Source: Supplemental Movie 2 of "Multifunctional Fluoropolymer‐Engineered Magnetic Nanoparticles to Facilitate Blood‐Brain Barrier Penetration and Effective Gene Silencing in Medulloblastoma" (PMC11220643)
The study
The authors coat iron oxide nanoparticles of about 3 nm with three polymers, two fluorinated with opposite block order (FNP1, FNP2) and one non-fluorinated (NFNP), load them with siRNA, and compare them in cultured cells and mice.

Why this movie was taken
It is one of three matching live recordings, one per nanoparticle; this one is FNP2 carrying siRNA labelled with Alexa Fluor 647, shown red in the paper's images. Cells were imaged on an Operetta system after transfection, every 30 min over 15 h according to the methods. The cell line is not labelled: the methods name HCM3 human microglia and hCMEC/D3 human brain endothelial cells for this imaging. The frames show a transmitted-light-like grey image with red; whether all the red is siRNA signal is not stated. The first frame is a narrower, closer view than the last, so the view changes within the file. No clock or scale bar is visible in these two frames.

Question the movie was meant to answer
Where is the labelled siRNA relative to the cells over time when FNP2 is the carrier?

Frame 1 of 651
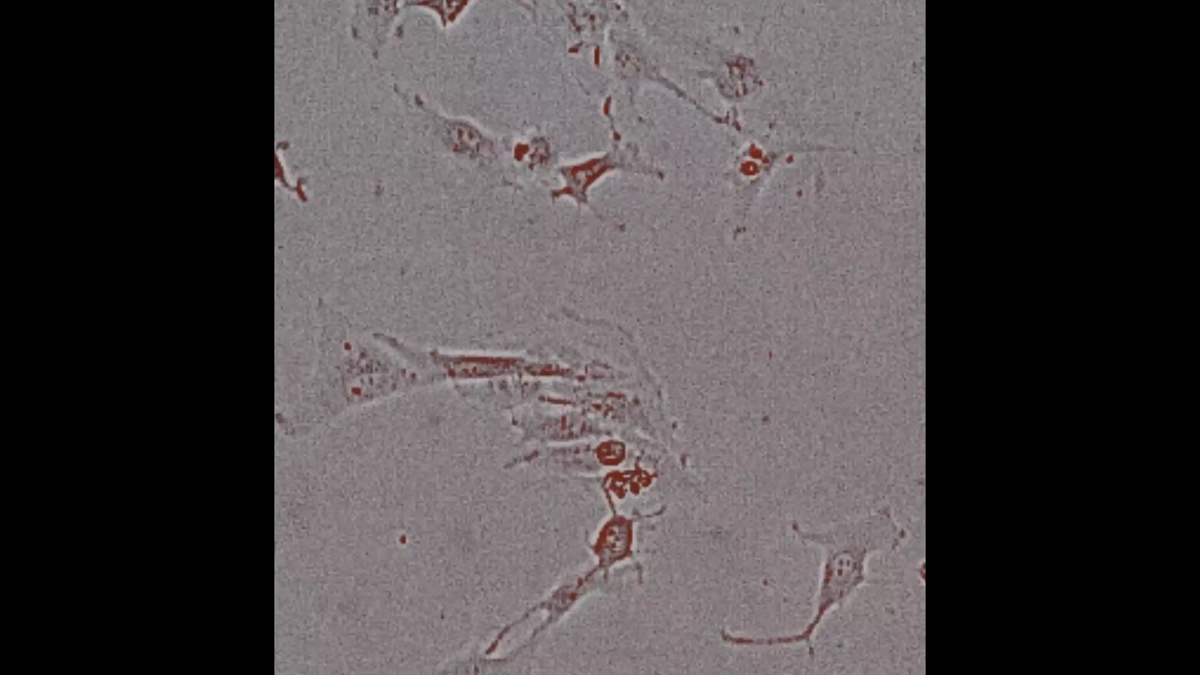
These are adherent human brain-derived cells, either microglia or brain endothelium, meeting siRNA carried by FNP2, an iron oxide core in a fluorinated polymer coat. Naked siRNA is too large and too negatively charged to cross a membrane, so carriers like this generally stick to the cell surface and are taken up by endocytosis. The cargo then collects in vesicles near the nucleus, and it silences genes only if some escapes into the cytosol, where Argonaute can load it. Fluorinated chains are thought to help with membrane interaction and escape. The movie asks where the Alexa 647 siRNA sits; on its own it cannot show silencing.

The cells are sparse and mostly attached, spread or spindle-shaped with long processes, and several touch in a loose cluster. A few compact, rounded bodies there could be dividing, detaching or dying cells. Flat cells show dark granules around a paler nucleus, probably vesicles and other organelles, with a few compact red spots that could be carrier-filled endosomes or surface aggregates. Red also fills whole slender cells and follows thin processes, wherever the cell is thick and optically dense. Some may therefore be transmitted-light contrast, so red at this first frame is not yet proof of uptake.

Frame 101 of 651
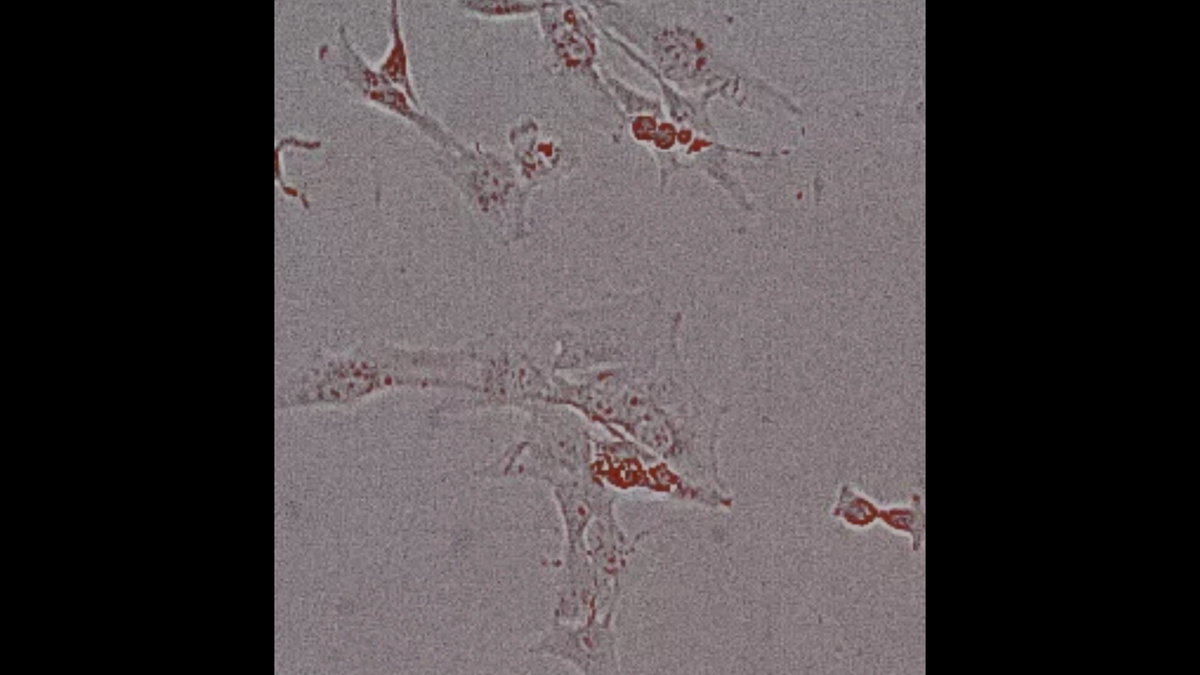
These cells are migrating and dividing, so the carrier has not visibly stopped them from cycling. The isolated cell beside the loose cluster pulls in its processes, rounds up, then pinches into two bodies joined by a narrow bridge, as in cytokinesis. The cell below the cluster probably divides too: it rounds, becomes a pair, and the pair flattens again. A third, near the upper cells, rounds with a bar across its middle like a metaphase plate, and two round bodies then sit there. The view advances in only three steps, about 1.5 h if acquisitions are 30 min apart as the methods say, a plausible pace for mitosis.

The overlay signal strengthens as cells round and fades as the lower pair and slender cluster cells flatten. That supports thickness or optical contrast as a large part of it, since flattening should not remove siRNA. A faint overlay patch that is not dark like the rest appears for one step on bare ground near the upper cells, perhaps a drifting fluorescent aggregate. Compact spots near nuclei persist and could be endosomal cargo. The grape-like clump in the cluster also persists, and could be carrier aggregates, large vesicles or a dying cell, so uptake remains unproven.

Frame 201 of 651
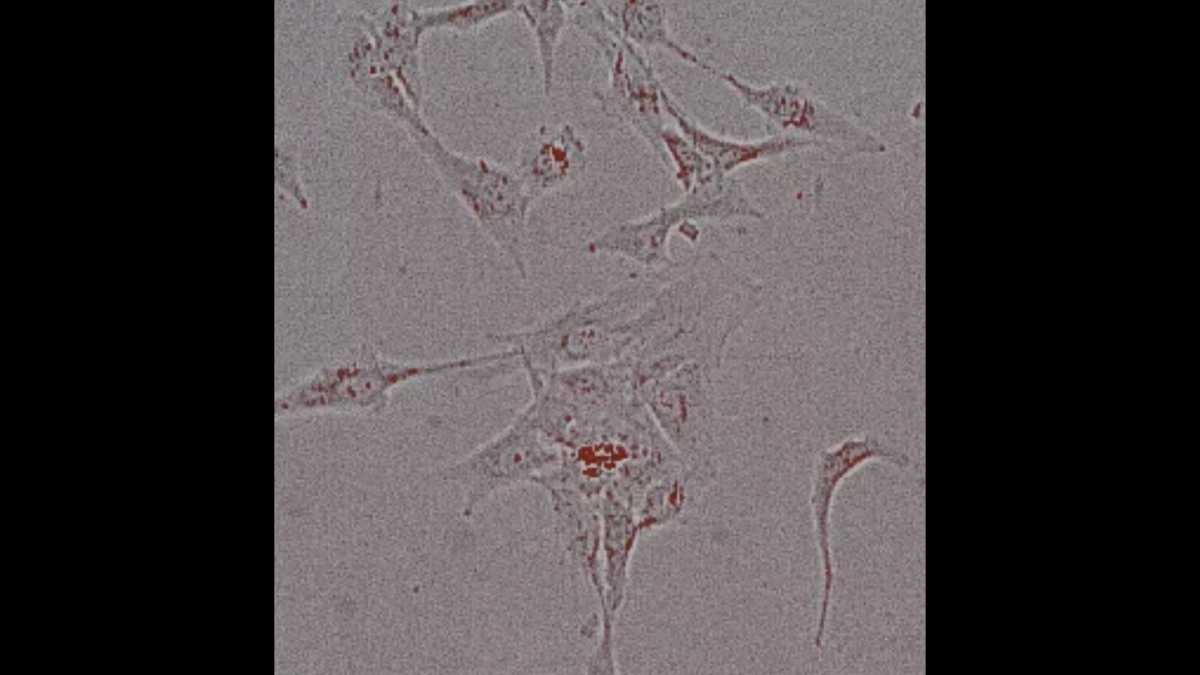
These cells complete one round of division and at least one more probably follows, so they remain motile and cycling, three steps further on and at about 3 h if acquisitions are 30 min apart. Beside the cluster, the cleft pair gives way to one elongated, migrating cell with a long tail; its sister has probably crawled out of view. In the upper group, the row of round bodies shrinks and flat, branched cells take its place, which fits daughters re-spreading better than death. A granular cell just above becomes two round bodies, then spindles, probably another mitosis.

Overlay signal again falls wherever cells spread, as expected if actin-driven flattening thins them. The clump in the cluster behaves differently: its surrounding cell loses most signal, yet a dense granular mass remains among flat cells, apparently beside a pale nucleus. That weakens simple cell thickness as its cause and favours packed late endosomes or lysosomes, engulfed debris, or carrier aggregates on top. A small ruffled cell also keeps its compact spot. Neither proves siRNA is inside, and no diffuse cytosolic signal suggesting escape is evident.

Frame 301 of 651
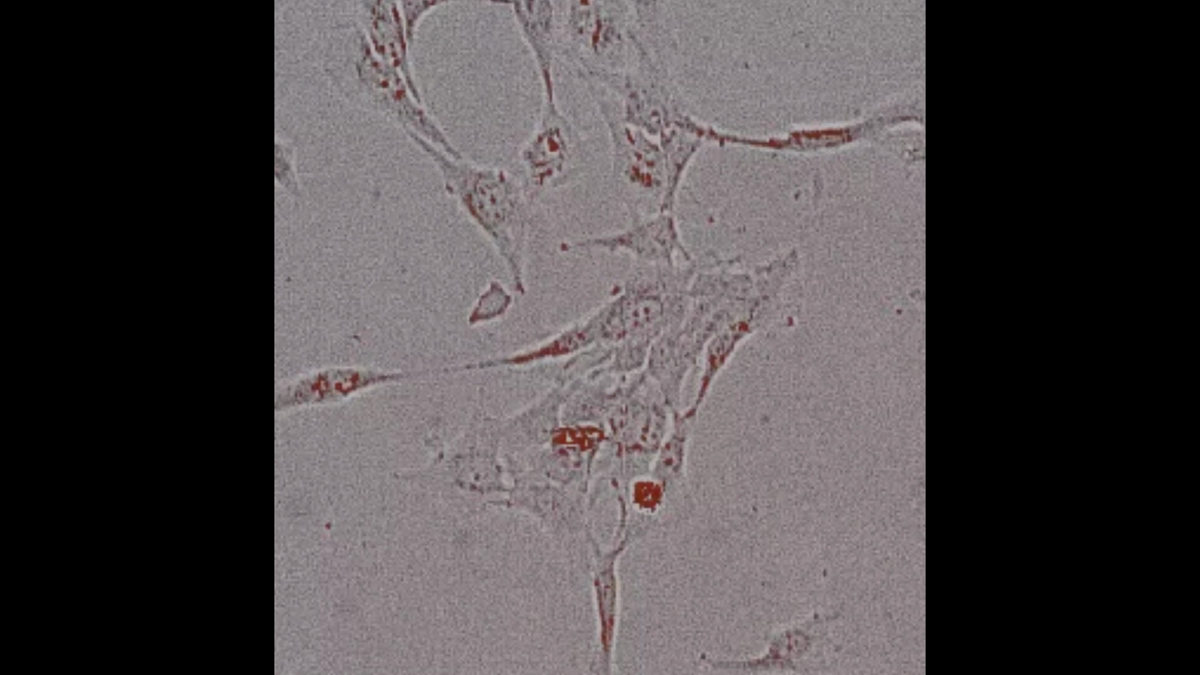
These cells keep migrating and reshaping as a loose, contact-making sheet, at about 4.5 h if acquisitions are 30 min apart. A flat cell on the cluster's outer edge narrows into a spindle and then stretches along the margin, probably by actomyosin contraction. Its overlay signal surges while it is narrowest and then partly fades. A neighbour of the clump briefly draws up with a crisp outline and re-flattens, so a division there is possible but unproven. These reversals again fit optical thickness better than siRNA arriving and leaving.

The granular clump persists and shifts only slightly beside pale nuclei while its neighbours rearrange, consistent with a stable perinuclear store of late endosomes or lysosomes, though a surface aggregate could also stay put. A dense, round body now sits below it: a rounding or dying cell, or settled debris. Similar dense specks appear briefly away from cells, so the overlay also marks cell-free material. No diffuse cytosolic release is evident.

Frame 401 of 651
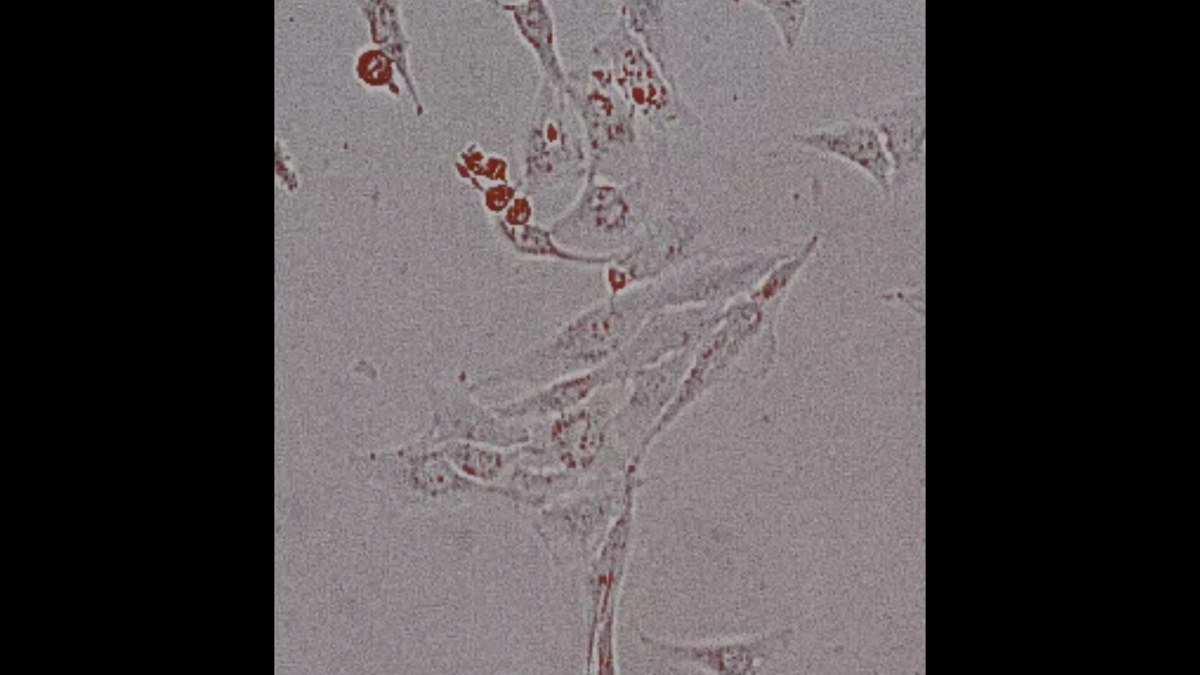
These cells divide again at the cluster's outer margin, at about 6 h if acquisitions are 30 min apart. Two round, touching bodies appear there and have flattened one step later, as daughters would. A spindle-shaped cell persists along the margin beside them, so the cell that narrowed earlier need not be the one that divided. A cell in the upper group draws up around a crisp nucleus, and two round bodies then sit there beside a lumpy mass. This could be cytokinesis, but dying fragments or arriving debris would look similar.

The granular clump lay against a pale nucleus, then vanished within one step, leaving an intact flat cell with modest perinuclear granules. That weakens my reading of a stable endosomal store and favours a surface aggregate or remnant of a dead cell coming off, though dispersal is possible. A second clump appears on a cell in the upper group and loosens into scattered granules, so such material can come and go. The dense body below the cluster also disappears, perhaps by detaching or re-spreading. The compact spot in a small upper cell persists, making it a better candidate for vesicular siRNA. No diffuse cytosolic signal is evident.

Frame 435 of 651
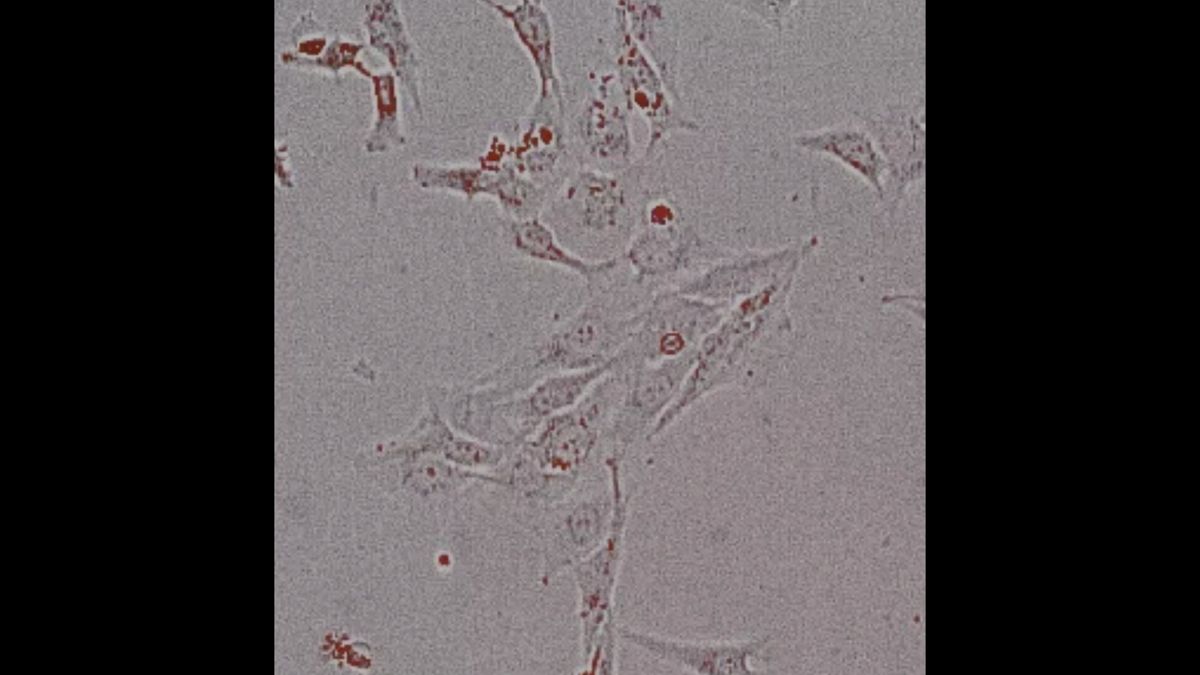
These cells appear to finish two divisions, one step further on and at about 6.5 h if acquisitions are 30 min apart. In the upper group, the two round bodies give way to flat cells, one reaching outward with a blunt process. That favours daughters re-spreading after cytokinesis over the dying fragments I had considered. The lumpy mass stays behind as a string of dense granules, so it is probably separate: carrier aggregates or cell debris on the surface. Farther out, the round cell beside a spindle-shaped one is replaced by two elongated bodies, probably daughters, whose overlay signal still outlines their thick edges.

New dense bodies appear on and beside the cluster, one ring-like, and two lie apart from any spread cell. Their arrival within one step suggests loose debris or aggregates, so dense overlay is not proof of uptake. Small granules now gather on one side of a nucleus in the cluster, and the upper group keeps compact spots; both remain plausible endosomal cargo, but almost every overlay spot is darker than bare ground, as dense organelles would also be. No diffuse cytosolic signal is evident.

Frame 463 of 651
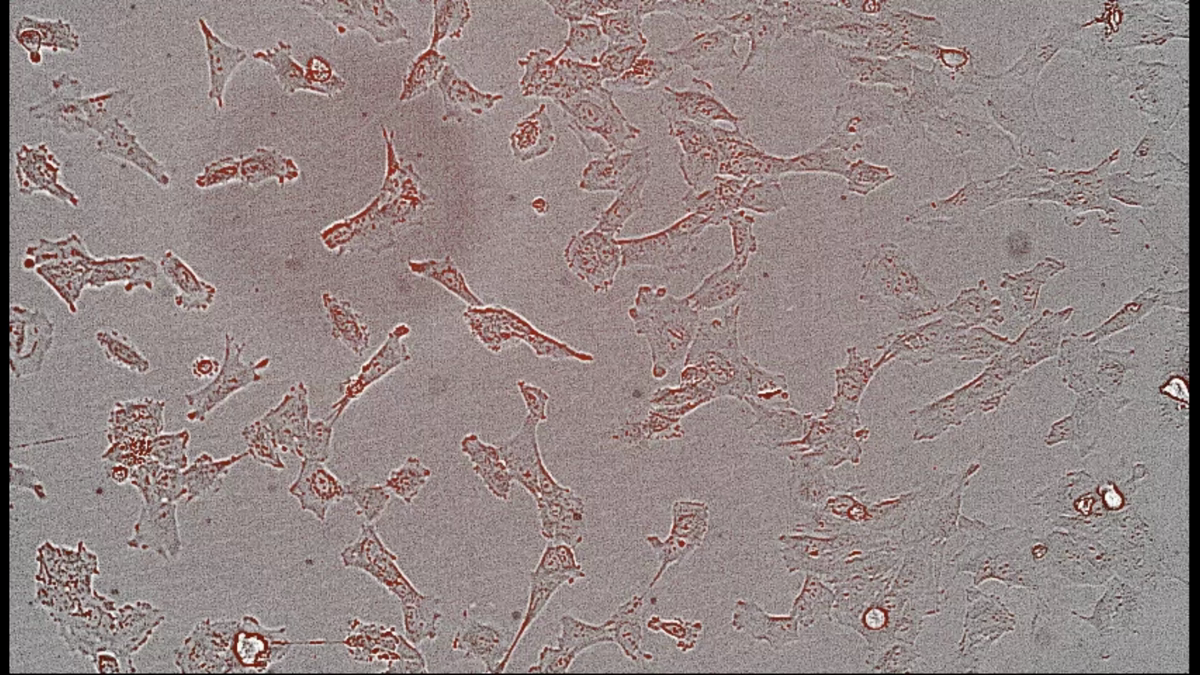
This is a different, wider population of cells, so none can be followed from the earlier cluster and the change in signal is not a response over time. The carrier is also in doubt: these same cells, in the same positions, open the recording the authors supply for NFNP, the non-fluorinated carrier. What this population does therefore cannot be credited to FNP2.

Most cells here are attached and spread, with tapering tails and scalloped, ruffled margins typical of crawling cells, presumably driven by actin at the front and myosin-based retraction behind. A few rounded, refractile cells could be dividing or dying; widespread detachment is not evident.

The overlay traces margins, tail tips and granules in nearly every cell, and rings the bright round cells without filling them. It is weaker where cells are crowded and flatter, though uneven illumination or focus could contribute. That pattern again suggests optical edges, and nearly all of the compact spots are darker than bare ground. Perinuclear granules remain plausible endosomes, but siRNA inside them is unproven. The broad tint extends across cell-free areas, so it cannot be read as cytosolic release.

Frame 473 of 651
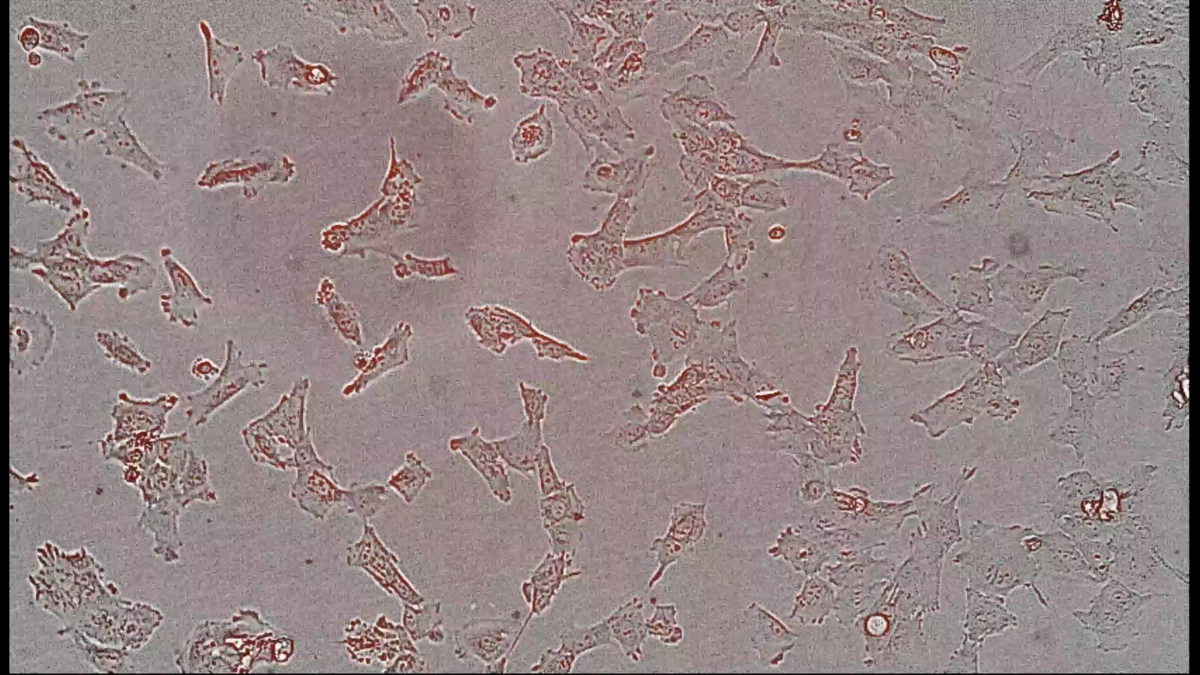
These cells stay alive and crawl by trading contacts. Most can be matched to the previous view, so this is continuous migration within the new population. Two spindle cells that met end to end have separated, and a thin bridge to a triangular cell has been lost. Both fit myosin-driven tail retraction after adhesions let go, although a cell at the bridge end may simply have crawled away. One flat cell keeps a concave edge slung between its neighbours, typical of tension held by corner adhesions.

Two rounded, refractile cells lose much of their brightness and show granular bodies, so they may be re-spreading, dividing or collapsing; another stays round.

The overlay follows the moving cells, gathering at tips, ruffles and thick ridges as they reshape. That again favours thickness over endosomal cargo. Small dense bodies appear or vanish between cells, probably loose debris or aggregates. Perinuclear granules persist, but neither uptake nor escape into the cytosol is shown.

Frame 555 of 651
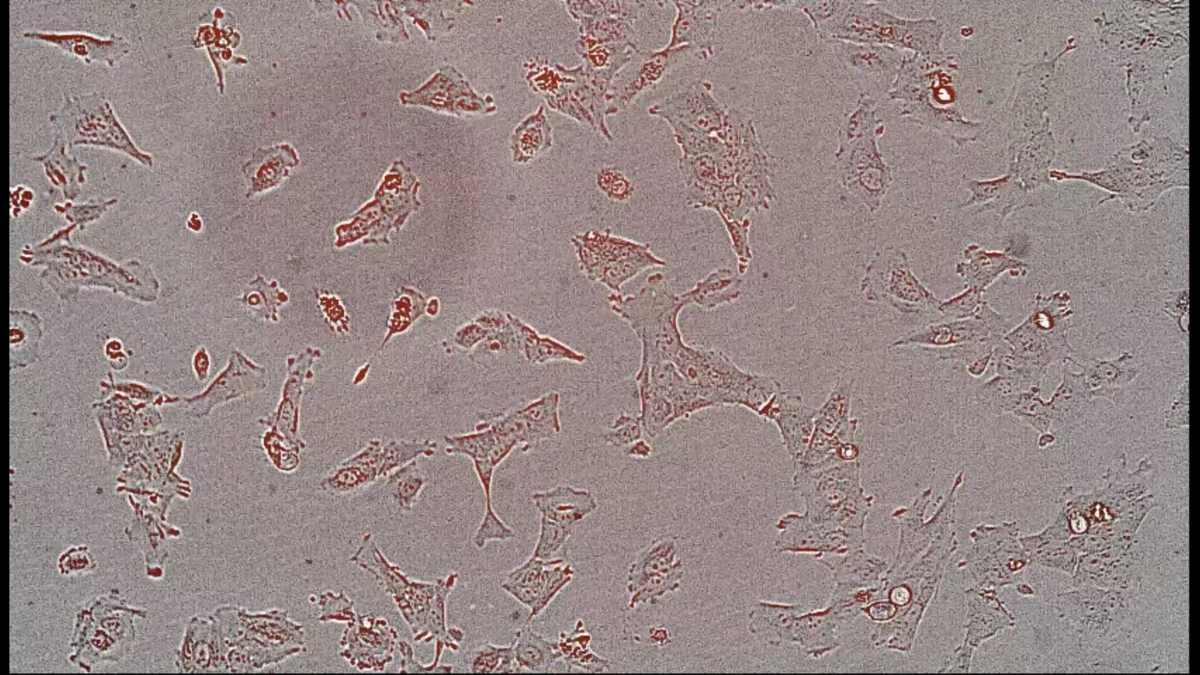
These cells are pulling apart, and a few are probably dying. The cell with the concave edge contracts into a compact body, which fits my earlier reading of tension held by its corners, while neighbours just below it now form a broad, arched sheet. At the left, a small cell joins the end of a chain, stretches into a thin bridge, breaks free and draws up into a compact, ruffled body, as expected if actomyosin recoils once adhesion fails.

Nearby, a spindle cell collapses into a lumpy, dense clump and shrinks without re-spreading, favouring blebbing death over mitosis. Lumpy masses also appear at the left edge and top left. A round body beside the chain instead becomes lens-shaped, so rounding is not always terminal. Without a control, migration, crowding loss or carrier toxicity cannot be separated.

The overlay intensifies as cells compact, so thickness still explains much of it. Granules remain around several nuclei, possibly endosomes, but no cytosolic release is evident.

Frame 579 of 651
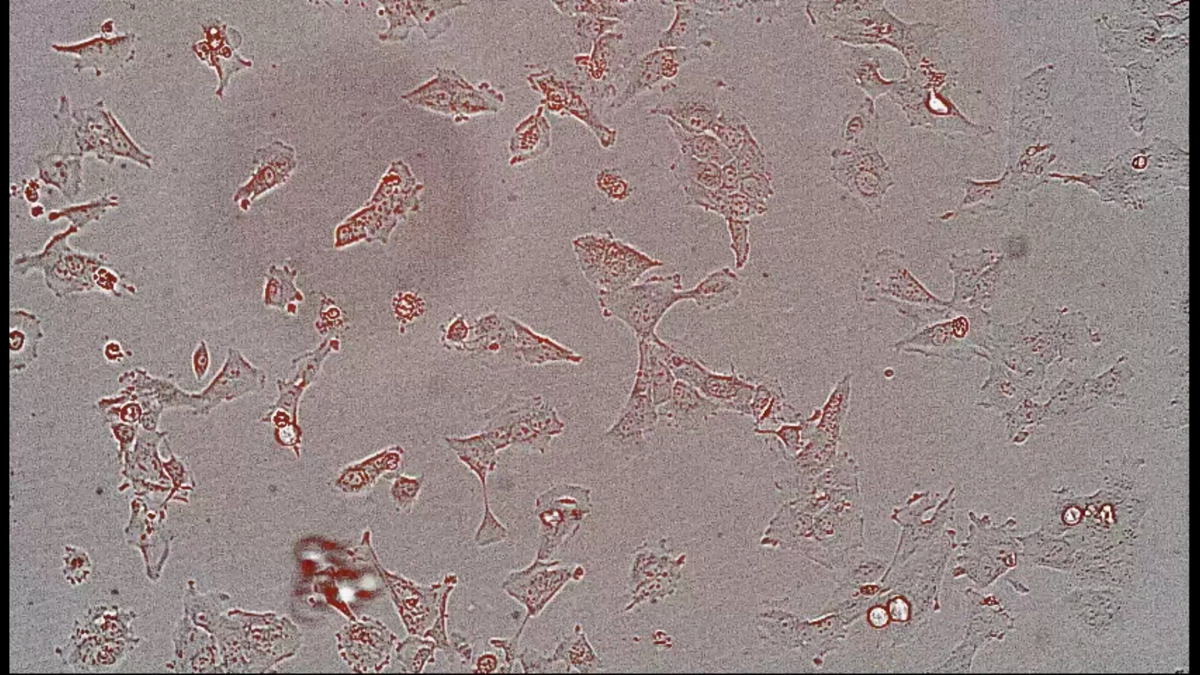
These cells keep pulling in and parting. The arched sheet narrows at its neck, and its lower part draws into slimmer cells, as expected if actomyosin tension outlasts weakening adhesions. Near the left chain, a long-tailed cell loses its tail, turns lumpy, then becomes a round body rimmed with granules. This looks like blebbing death, though a rounded cell with retraction spikes is possible. The chain itself opens gaps, yet its lower tip spreads a clear lobe, so its cells are still active.

Near the lower right, a round cell and its oval neighbour become two equal, touching, refractile bodies. That could be cytokinesis, or two cells rounding together. A bright cell near the upper right becomes pointed, suggesting re-spreading.

A large, blurred mass arrives abruptly near the lower left, probably a floating clump of dead cells or debris above the focal plane. Its dark parts carry strong overlay, further evidence that overlay tracks optical density. Perinuclear granules persist; neither uptake nor cytosolic release is demonstrated.

